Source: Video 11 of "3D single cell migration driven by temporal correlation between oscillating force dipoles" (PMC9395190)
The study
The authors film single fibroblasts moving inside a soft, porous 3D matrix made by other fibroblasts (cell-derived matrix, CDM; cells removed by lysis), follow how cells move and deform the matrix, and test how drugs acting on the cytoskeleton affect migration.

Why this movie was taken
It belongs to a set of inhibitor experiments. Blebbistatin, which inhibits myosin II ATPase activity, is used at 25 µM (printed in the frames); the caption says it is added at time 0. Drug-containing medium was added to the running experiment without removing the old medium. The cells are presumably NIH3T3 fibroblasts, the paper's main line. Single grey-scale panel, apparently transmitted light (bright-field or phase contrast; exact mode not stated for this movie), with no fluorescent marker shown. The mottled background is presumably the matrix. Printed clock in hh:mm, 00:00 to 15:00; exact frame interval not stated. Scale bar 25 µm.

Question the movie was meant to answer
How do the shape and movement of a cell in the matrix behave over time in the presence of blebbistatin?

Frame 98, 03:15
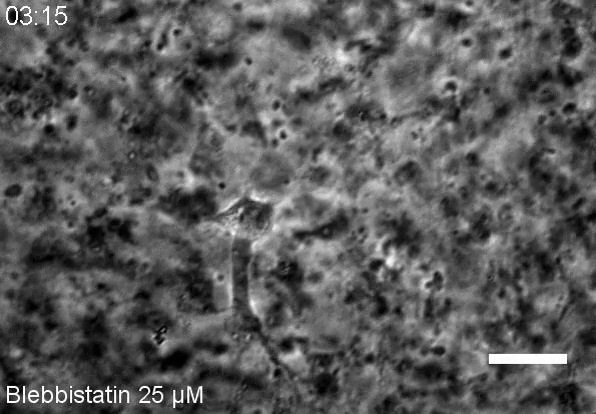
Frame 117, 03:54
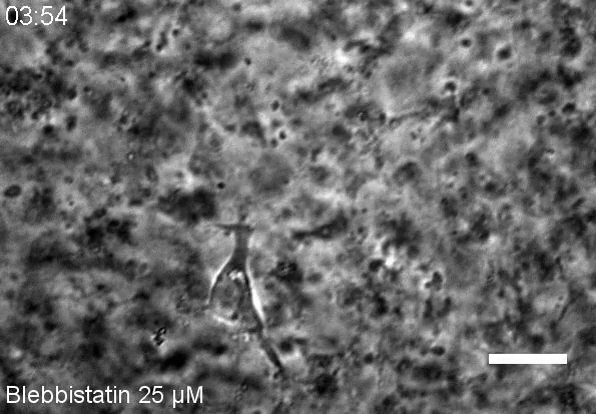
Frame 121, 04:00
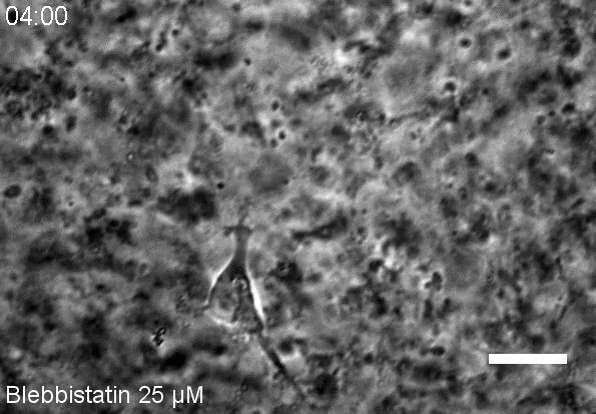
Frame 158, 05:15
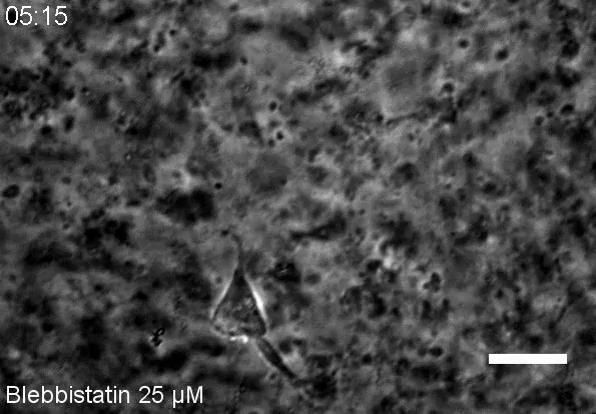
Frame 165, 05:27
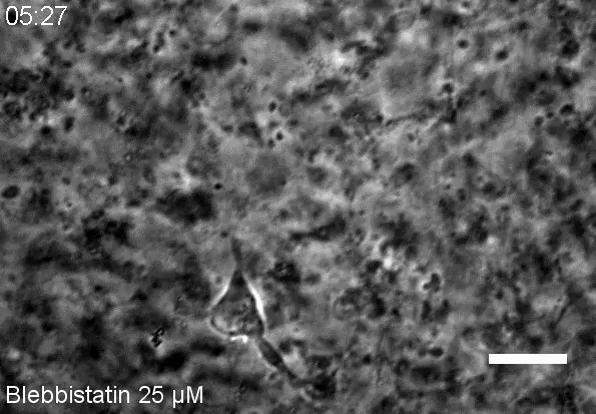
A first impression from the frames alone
The route is laid down early: the front process stops gaining reach hours before the body finishes travelling along it. Seen: the surviving fork arm reaches almost to the dense patch near the edge of the view by about 02:36 and gains little after about 04:00-05:00. The body enters this process in two slips (about 03:24-03:33 and 06:30-06:45) and parks beside the same patch from about 09:18. Inference: protrusion and body transport are split into two phases hours apart, so the cell uses up a prebuilt anchored process and then stops, rather than cycling protrusion and pulling. This would make the late stall a failure to build a new front, as well as or instead of a pulling failure. The tip was mostly in view until about 06:30, so the first part does not depend on the hidden front.

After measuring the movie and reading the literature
Front arm precedes body, but keeps changing
In one fibroblast filmed with blebbistatin, a thin front arm is laid down hours before the cell body moves into it, but the arm briefly lengthens, reroutes and thickens in the meantime, so the idea that the drug splits protrusion and body movement into two separate phases is not supported and its cause is untested.

What cannot be tested comes first. There is one blebbistatin cell and no vehicle movie, so a drug effect on timing cannot be judged; the front leaves the frame, so a failure to build a new front cannot be judged either.

A fibroblast in soft fibroblast-made matrix sends a process down and forks it; one arm survives. After removing duplicates and drift, the arm is detectable from about 2:00 and lies near the dense patch by 2:36. The body makes two quick moves, about 3:24-3:36 and 6:30-6:48, and is nearly still from about 9:00. Only the second enters the arm beyond the fork.

The first reader is right that net reach hardly grows: the ridge measurement is 32-43 px until 4:30 and 45-49 px from 5:15 to 6:30. But the arm is not a finished track. It briefly extends 7 um (detector) to 12 um (by eye) farther around 4:45-5:06, after the first slip, then loses its thin end at 5:09-5:15 and reroutes into the patch. Meanwhile it thickens steadily, from 1.3 um at 2:36 to 5.2 um at 6:12 (one arm, one position). A rough edge spreads into the patch at 8:06-9:09. Front remodelling and body movement therefore overlap. That the thickening is cytoplasm arriving ahead of the nucleus is inference.

The late stall stays open: the tip comes within 2 um of the border and the body crosses it from about 8:30. The patch shows no inward tug at the second slip; its sub-micrometre shift is away from the cell.

Controls are mixed. Process-first order holds in 2 of 2 timed untreated movies. Lags are about 0.8 and 3.2 hours in video 5 (visual), and at least 1.4 and more than 1.8 hours in video 7, where the movie cuts them off. The treated cell's two lags, 3.4 and 4.5-5.5 hours, are longer than both fully timed control values. So hours-long lags are not peculiar to the drug, but a drug-lengthened lag is not excluded.

The source paper shows a branched blebbistatin cell and short tracks but gives no tip-to-body timing in the parts examined. Protrusion persisting while translocation suffers under blebbistatin is already reported in 3D gels (PMC4623072). The best reading is ordinary process-first migration, slow and saltatory. Only the steady thickening before the slip merits measuring again, with a nuclear marker, wider field and vehicle controls.

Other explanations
1. First reader's version: protrusion ends early, the cell uses up a prebuilt anchored arm and stalls because no new front is built. About 12%. For: net reach nearly flat 2:15-6:30; body enters hours later and stops by the patch; treated lags longer than the fully timed control lags. Against: transient gain after slip 1, tip loss and rerouting at 5:09-5:15, spreading edge at 8:06-9:09; one control reading of 3.2 h. The stall part is untestable because the front leaves the frame.
2. The drug lengthens an otherwise ordinary tip-to-body lag. About 40%, compatible with the best explanation. For: 2 of 2 treated lags above 2 of 2 fully timed control lags. Against: 1 treated cell, no vehicle, 2 control values are lower bounds, no statistics.
3. Cropping or focus hides the true front. About 25% as a contributor. For: tip 2 um from the border, body cut by it from about 8:30. Against: the thin extension is lost inside the frame at 5:15.
4. Late stall is injury, toxicity or a tight pore. About 30% for the stall alone. For: rounded, granular cell from about 8:00. Against: contents keep moving to 15:00.
5. Pulling on the patch drives slip 2. About 10%. Patch displacement is +1.6 px at 6:00, +2.7 at 6:24, +2.8 at 7:00 in x, away from the cell, with +1.0 to +1.4 px in the far-right field. No inward tug seen; shift under 1 um; match score falls once the cell overlaps.

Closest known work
Nearest, opened: PMC4623072. Fibroblasts in 3D collagen/fibrin with 30 uM blebbistatin still emit protrusions but translocate inefficiently; authors suggest nuclear drag, 'stuck' nuclei or weak adhesions. Same: front formation survives, body transport impaired. Differs: hydrogels and a PDGF gradient; no arm lag or thickening time course in the parts read. Left as new: only the timing details of one cell (lag, rerouted tip, steady thickening before a slip).
PMC9982589 (passages opened): stick-slip migration on 1D fibres; IRSp53 loss uncouples nucleus from cell movement. Different perturbation.
PMC11790904 (not opened; opening only): neurons alternate leading-process extension and saltatory soma translocation. Same two-step order, other cell type.
PMC7480866 (not opened; opening only): 'push-pull' model of a finger-like protrusion that adheres and pulls the body. Same sequence in theory.
Searches in checks found no paper timing tip against body in blebbistatin-treated fibroblasts in cell-derived matrix.

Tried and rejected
Raw frame timing rejected: one third duplicates. Uncorrected early positions rejected for drift. Path kymograph showed body slips but no clean tip trace, so a ridge detector with null lines was used; detector values after 6:30 not used because the null line near the patch is contaminated after 6:45. Optical flow near the patch too noisy. Automatic body finding in video 5 locked onto debris at several times; only checked positions used. My earlier video 7 lag of 1-1.5 h is withdrawn: arms were already at y about 345 at 0:00 with the body centre there at about 1:22 (at least 1.4 h), and a tip at y about 470 at 0:32 was still ahead of the body, centre about 430, at 2:22 (more than 1.8 h). My earlier statement that controls decide against a drug effect is also withdrawn. Video 1 looked at, not measured.

